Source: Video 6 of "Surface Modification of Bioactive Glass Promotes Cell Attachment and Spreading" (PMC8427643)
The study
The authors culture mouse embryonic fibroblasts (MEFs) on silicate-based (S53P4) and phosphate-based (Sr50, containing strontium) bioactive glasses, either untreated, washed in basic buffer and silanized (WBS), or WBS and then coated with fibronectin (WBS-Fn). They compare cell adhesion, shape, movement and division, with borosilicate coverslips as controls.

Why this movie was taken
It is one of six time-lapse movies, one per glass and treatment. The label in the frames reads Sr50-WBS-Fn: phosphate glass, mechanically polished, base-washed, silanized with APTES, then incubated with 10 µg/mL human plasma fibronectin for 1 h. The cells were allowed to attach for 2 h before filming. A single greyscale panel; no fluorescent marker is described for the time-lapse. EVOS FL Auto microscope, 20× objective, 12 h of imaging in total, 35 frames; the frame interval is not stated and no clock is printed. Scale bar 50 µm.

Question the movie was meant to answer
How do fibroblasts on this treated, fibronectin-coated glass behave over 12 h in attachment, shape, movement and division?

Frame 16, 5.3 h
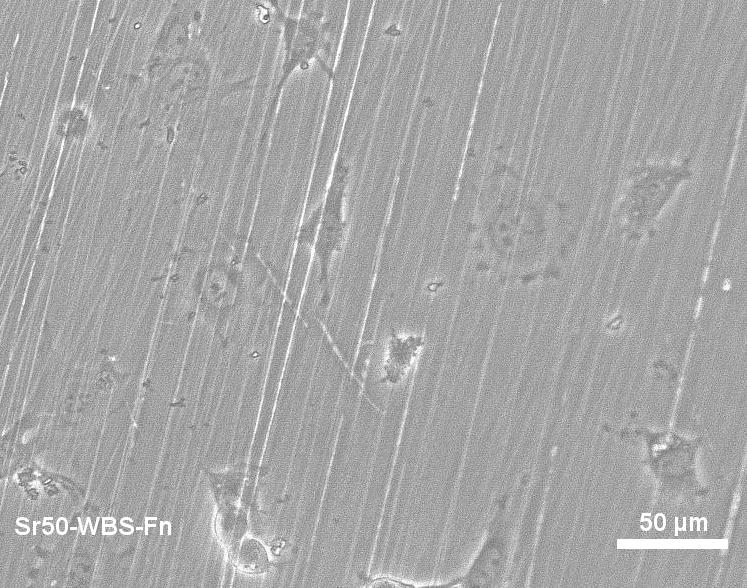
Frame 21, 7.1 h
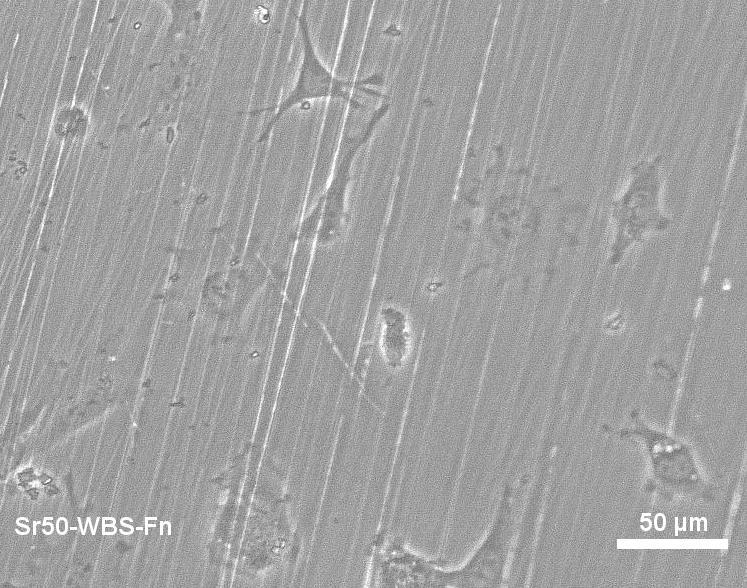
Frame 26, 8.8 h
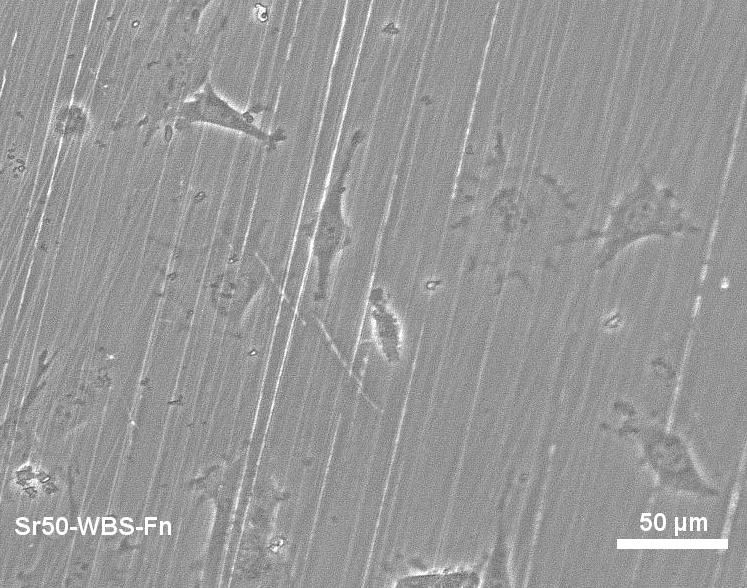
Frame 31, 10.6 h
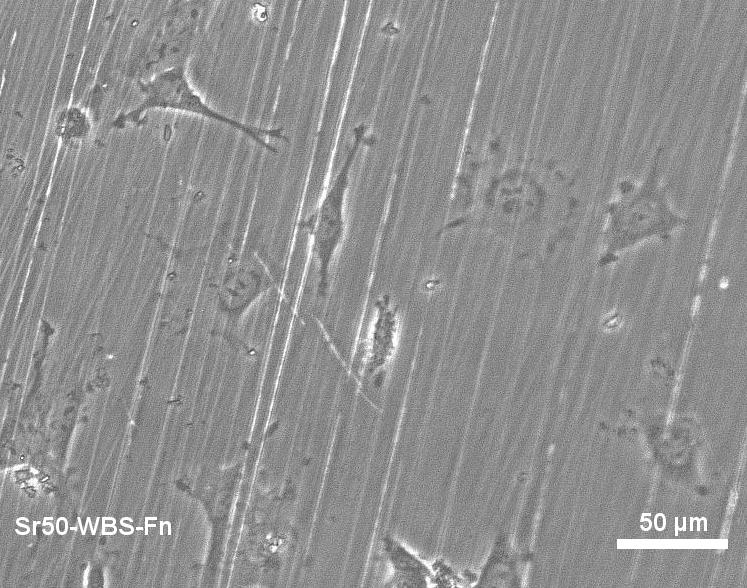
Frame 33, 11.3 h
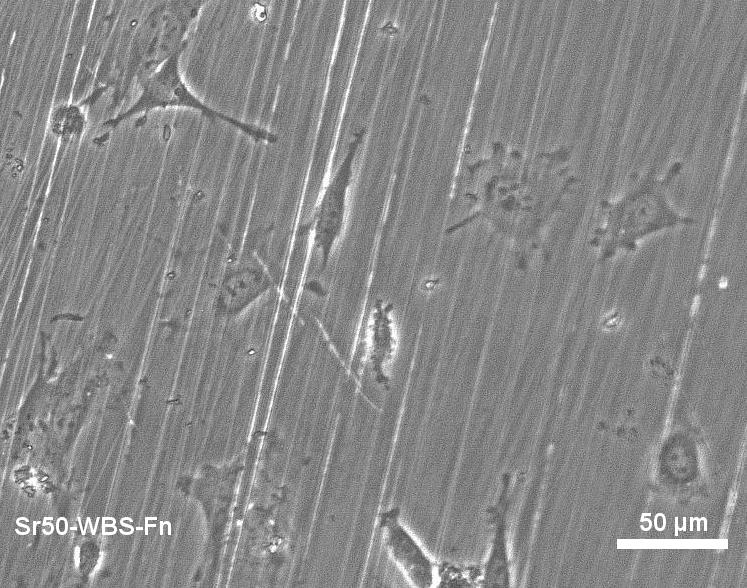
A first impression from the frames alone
The star-shaped fibroblast seems to carry a small refractile particle as cargo, and the particle changes side on the cell as it repolarizes. Seen: a small ring-like refractile particle lies beside this cell's arm from about 4.2 h, at the lower margin of its body at 6.4-7.1 h, on its right side by 7.8-8.1 h, and on its upper rear margin from 8.8 h. As the cell goes left the particle goes with it, by roughly 60 µm between 7.4 and 10.9 h, while other debris on the glass stays put. It is briefly outside the close-up at 5.6-6.0 h, so identity across that gap is assumed. Known: fibroblasts can bind particles on their surface and move them rearward with retrograde actin or membrane flow. Inference: the particle was picked up from the glass or medium and reports surface flow relative to the cell. If it is a loosened glass or corrosion-product particle, the cells are also clearing or taking up material from a dissolving substrate. The notes do not mention this cargo.

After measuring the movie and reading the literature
One crawling fibroblast carries a tiny particle
One mouse fibroblast crawling on coated phosphate glass kept a particle about 3 micrometres wide at its edge for several hours and carried it tens of micrometres, which cells are already known to do; one cell on the uncoated glass appears to do the same with a larger scrap.

What the particle is made of, how high it sits and where it came from cannot be tested in these files. What can be shown is that one fibroblast near the top of the Sr50-WBS-Fn movie carries a small body. It is a dark ring with a lighter centre, seen at the cell margin in 18 of 18 frames from 3.9 to 9.9 h and probably until 11.3 h. The ring has a radius near 3 pixels in 9 of 9 frames measured, about 2.7 µm across. The gap that worried the first reader is filled in the full frames.

Between 7.4 and 10.9 h the particle moves 57 µm and the hand-marked body 62 µm. Step correlation is moderate (0.64 and 0.67). Three of four static debris pieces stay within 0.64 µm; the fourth, beside cells, reaches 3.6 µm.

The change of side is seen. The particle hangs below the body in most frames until 7.1 h, lies to its right at 7.8-8.5 h, and then sits on the trailing right margin. It looks double in several frames, so it may be a tumbling bilobed body or a pair.

It is most likely outside the cell: a bright strip separates it from the dark cell edge in the three frames tested, though weakly in one. Mineral debris, a cell fragment and an apoptotic body all fit. Several results do not help the pickup idea: the arrival is not seen, no free precursor was found, and the one ring-like spot on the glass that was profiled did not match.

Retrograde surface flow is untested. Frames are 21 min apart, while lamellipodial beads move at about 47 nm/s. The particle drifts from the body centre slowly and then returns, which goes against steady rearward flow. Passive attachment is enough.

One other carrying event was found, in 1 of 5 other movies. On untreated Sr50 a dark flake appears by 1.8 h, stays until a cell reaches it by 4.2 h, and a similar scrap is about 46 µm away at 8.1 h. Its dark area is smaller there, so identity is by eye. Two further movies are only possible cases.

The source paper text read and all its figures do not report this. The nearest paper opened already shows embryonic fibroblasts collecting microparticles from the dish; spreading cells also clear particles and debris. Only the setting is new, with one cell here and one on bare Sr50. Cells clearing fragments of dissolving glass remains possible but unsupported. This is an ordinary event.

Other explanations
1) Internal vacuole or lipid droplet: about 0.05. Against: outside the dark outline in f13 and f19-21. For: overlies the body at f23-24 and f33.
2) Persistent bleb, cell fragment or apoptotic body (a subset of the best explanation): about 0.3. For: round, sometimes bilobed, no free precursor seen, no matching ring on the glass. Against: lasts hours, unlike an ordinary bleb (established knowledge).
3) Different objects linked by mistake: about 0.1. For: doublet at f22-27, 21-min gaps, steps up to 15.9 µm, no chance-linking test. Against: a ring of the same radius at this cell in 9 of 9 frames measured.
4) Loosened glass or corrosion product (also a subset): about 0.15. No composition data, no source pit seen, static debris did not move.
5) Drift, splice or compression artefact: below 0.02. Drift is smooth, about 10 px in total, shared by static debris.
6) Later uptake at f30-33: about 0.25; the ring loses contrast and sits inside the outline, but lying above the cell looks the same. Untested.

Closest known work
Nearest: PMC10937934 (opened in passages): mouse embryonic fibroblast 3T3 cells find microdiamonds and latex beads on the dish, take them up via lamellipodia and move them to the nucleus. Same: embryonic fibroblasts collecting micron-scale particles from a surface. Differs: known added particles with uptake shown; here an unknown body, mostly at the cell edge, on phosphate glass. What is left as new is only the setting: one unknown particle on one cell on this glass.
PMC5299216 (opened in passages): beads on Swiss 3T3 lamellipodia move rearward with actin at 46.6 nm/s; our interval cannot test it.
PMC5691206 (opened in passages): spreading cell aggregates clear particles from fibronectin-coated glass, internalizing or adsorbing them, and also remove cell debris; cites single cells 'vacuum-cleaning' particles.
PMC6364505 (opened in passages): Dictyostelium picks up and carries particles, including 4.5 µm beads.
PMC5712531 (search abstract only): fibroblasts are known to engulf apoptotic cells. PMC7344553 (search abstract only): NIH 3T3 cells with bioactive-glass dressings; no tracking stated in the abstract.

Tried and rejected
Automatic ring-template tracking: good in clean frames, confused elsewhere (NCC down to 0.28); replaced by hand-marked positions. Free precursor in f5-10: none recognised. Static ring at (138,24) as a matched object on glass: profile did not match, though its position was not drift-corrected. S53P4-WBS-Fn cluster as a second carried cargo: position wanders without clear transport and the static reference correlated poorly (0.28-0.36), so only possible. Surface flow from offset changes: reverses and is under-sampled. Not run: a chance-linking test.

